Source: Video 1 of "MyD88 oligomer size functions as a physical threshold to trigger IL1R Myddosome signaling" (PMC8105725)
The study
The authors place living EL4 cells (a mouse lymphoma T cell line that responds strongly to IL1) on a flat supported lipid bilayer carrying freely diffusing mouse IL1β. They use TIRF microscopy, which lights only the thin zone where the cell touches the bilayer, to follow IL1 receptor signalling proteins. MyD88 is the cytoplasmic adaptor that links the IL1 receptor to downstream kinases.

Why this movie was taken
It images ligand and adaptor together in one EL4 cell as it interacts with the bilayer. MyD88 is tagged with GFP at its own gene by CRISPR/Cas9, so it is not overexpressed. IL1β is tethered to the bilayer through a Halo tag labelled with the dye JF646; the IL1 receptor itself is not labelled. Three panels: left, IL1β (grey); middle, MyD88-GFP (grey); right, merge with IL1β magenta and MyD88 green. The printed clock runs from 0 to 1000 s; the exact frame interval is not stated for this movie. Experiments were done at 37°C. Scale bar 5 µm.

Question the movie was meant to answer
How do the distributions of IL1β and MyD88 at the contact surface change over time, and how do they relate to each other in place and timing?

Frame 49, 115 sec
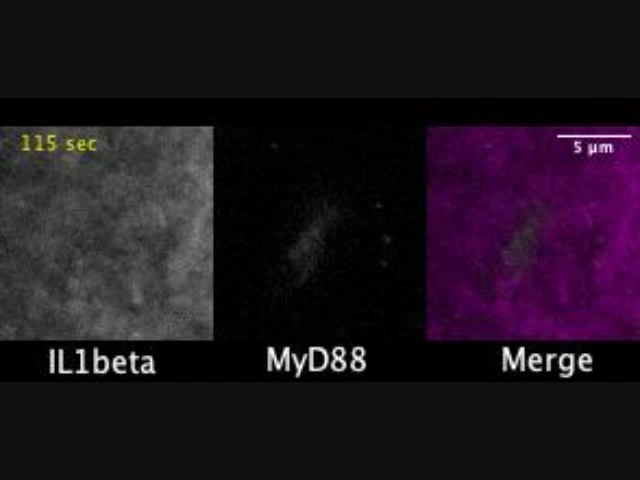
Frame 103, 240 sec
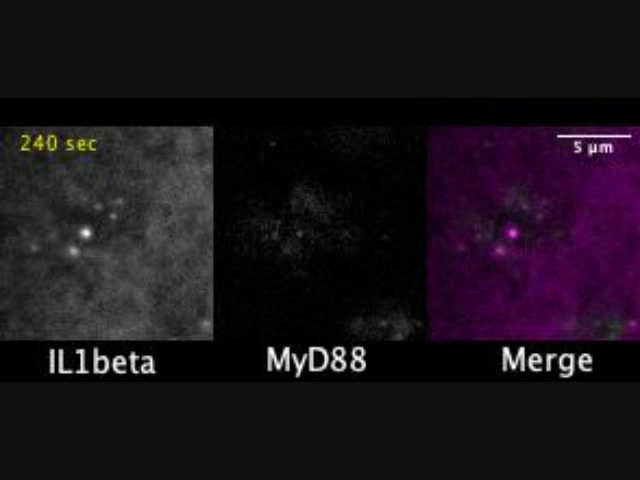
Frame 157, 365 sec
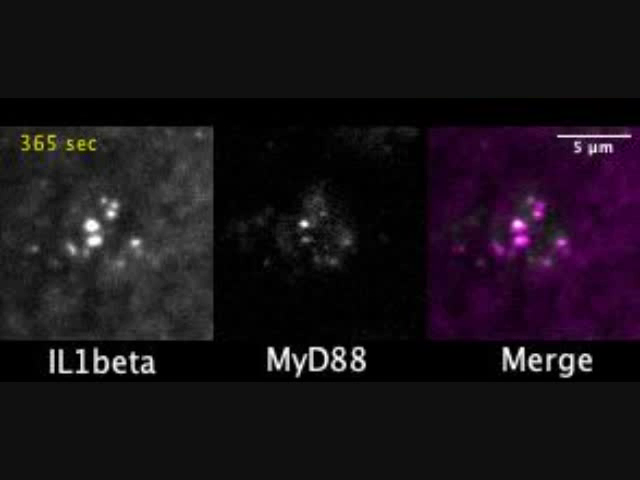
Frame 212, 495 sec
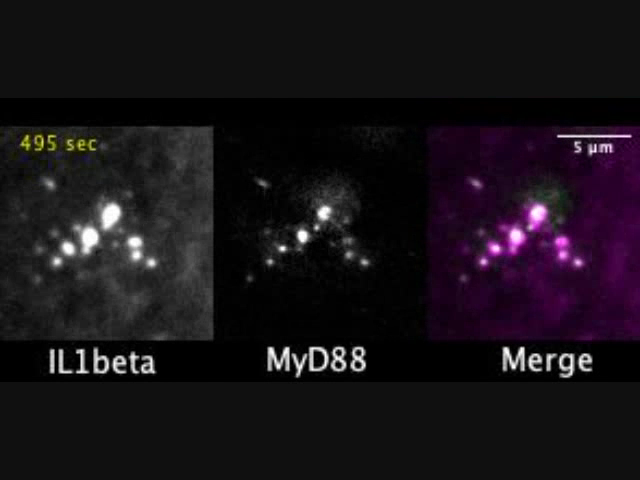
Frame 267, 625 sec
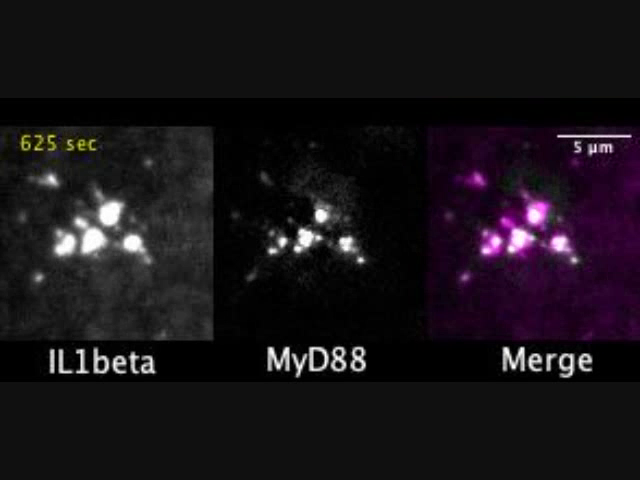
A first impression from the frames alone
A MyD88-poor ligand cluster gains strong MyD88 only after receiving ligand and one MyD88 spot from its neighbour: possible seeding. Seen: the central clusters join at about 385-395 s and divide by about 425 s. One MyD88 spot goes with the part that joins the upper cluster. That cluster had held ligand for over a minute with little lasting MyD88, yet gains new MyD88 from about 435 s and is bright by 450 s. Known: MyD88 death domains assemble cooperatively into Myddosomes. Inference: the slow step may be nucleation, so a transferred assembly or a few receptors holding MyD88 could template recruitment at a silent cluster. Simple addition of ligand and receptor fits equally well. If seeding is real, Myddosome formation would spread between receptor zones and not start independently at each.

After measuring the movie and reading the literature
New MyD88 grows apart from the transferred spot
In one cell, a receptor patch that took over ligand and a MyD88 spot from its neighbour built its new MyD88 about 0.9 µm from that spot, and 8 of 17 MyD88 starts in the movie had no visible link to a bright MyD88 spot, so seeding is not needed, though it is not ruled out as a help.

The test that would settle seeding could not be run: comparing MyD88 onset after MyD88-positive and MyD88-negative fusions at equal ligand gain. Only one movie has a ligand channel, and it is clipped. What follows is one exchange event in one cell, plus a count of 17 onsets in that movie.

The event is real. Two central IL1β clusters join at about 385-400 s. The lump stretches, divides, and its upper piece joins a third cluster at 415-430 s, with one MyD88 spot at the junction. Upper ligand more than doubles by 445 s, and distal MyD88, excluding that spot, triples between 430 and 450 s.

The details do not favour seeding by that spot. It hardly moves, does not measurably grow (its peak is near the ceiling), and remains separate until about 495 s. The new MyD88 is 0.7-1.0 µm away at 440-450 s. The upper cluster was not silent: it held transient MyD88 at 345-350 s and was rising before the ligand jump. Against this, at 425-430 s the brightest distal pixel was 0.55-0.61 µm from the spot, and the two signals overlap at 445-465 s.

Other clusters give the comparison. A lower-left cluster doubled its ligand without a clear bridge and switched on at 445-450 s, in step with the upper cluster. Over the movie, 8 of 17 onsets had no ligand bridge to a bright MyD88 spot in the previous 30 s; 9 of 17 did. Visible transfer is therefore unnecessary for assembly. Whether it speeds assembly is untested, since so many onsets are bridged.

I favour ordinary local recruitment to accumulating ligand-bound receptor, in a cell-wide wave (bright spots 3 to 8 between 430 and 460 s). Ligand amount alone does not explain it: three unbridged onsets were at low ligand and one ligand-rich cluster lagged. Cause is inferred.

The source paper already reports ligand clusters first, transient then stable MyD88, and fusion and fission; Fig. 2C plots clusters of this cell. Fig. S3F offers only stills, and the Fig. 7D model has no transfer between clusters. A later paper of the group describes merging and splitting. What remains new is a description of one exchange, which is modest.

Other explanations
1. Seeding by the visible transferred spot, about 5%. For: T arrives 10-25 s before the distal rise; MyD88 death domains assemble cooperatively (established); 9 of 17 onsets were bridged. Against: distance, no measurable growth of T, and unbridged onsets at the same time. The 8 unbridged onsets show seeding is unnecessary; they do not show that it never helps.

2. Seeding by MyD88 too dim to see, about 8%. For: exchange of receptors carrying a few MyD88 would be invisible. Against: no positive evidence.

3. Cell-wide change in contact or available MyD88 as main driver, about 15%. For: diffuse MyD88 beside the upper patch rises 9 to 36 (395-450 s), bright spots rise from 3 (430 s) to 8 (460 s), and some starts are at low ligand. Against: the gain is focal, and some ligand-rich clusters lag. It may act together with ligand gain.

4. Only the transferred spot moving, or a display or splice artefact, about 2%: both signals are seen at once, and frames are regular.

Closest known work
Nearest: PMC8105725 (source; opened): same cell, same order of ligand rise then stable MyD88, same fusion and fission of puncta. Left as new: only the description of this one exchange and the bridged/unbridged count.
PMC10561168 (same group, EMBO Rep 2023; opened by passages): Myddosomes coalesce, merge and split, coupled to IL1/IL1R. The passages read do not test seeding between clusters.
PMC13012725 (eLife 2026; opened by passages): MyD88 did not supersaturate in that yeast assay, with a stated possible false negative. No receptor clusters.
PMC5825206, PMC7054835, PMC9342958: not opened; abstracts only: related assembly mechanisms.

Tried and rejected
Growth at the transferred spot: none measured, though the same kind of integral detects the distal patch and the lower-left cluster. Spot swap at 400-405 s: unlikely by nearest-neighbour linking, but the other spot jumps about 0.75 µm. Merge panel for unclipped ligand: saturates too. A single ligand threshold for onset: came out against. Distance of onsets against random ligand-positive points in the main movie: no clear excess either way. The bridge cut of about 100 grey levels was chosen after seeing a gap between 97 and 131; the lower-left cluster lies at its edge (97). Tracks are automatic and not hand-checked for all 17.

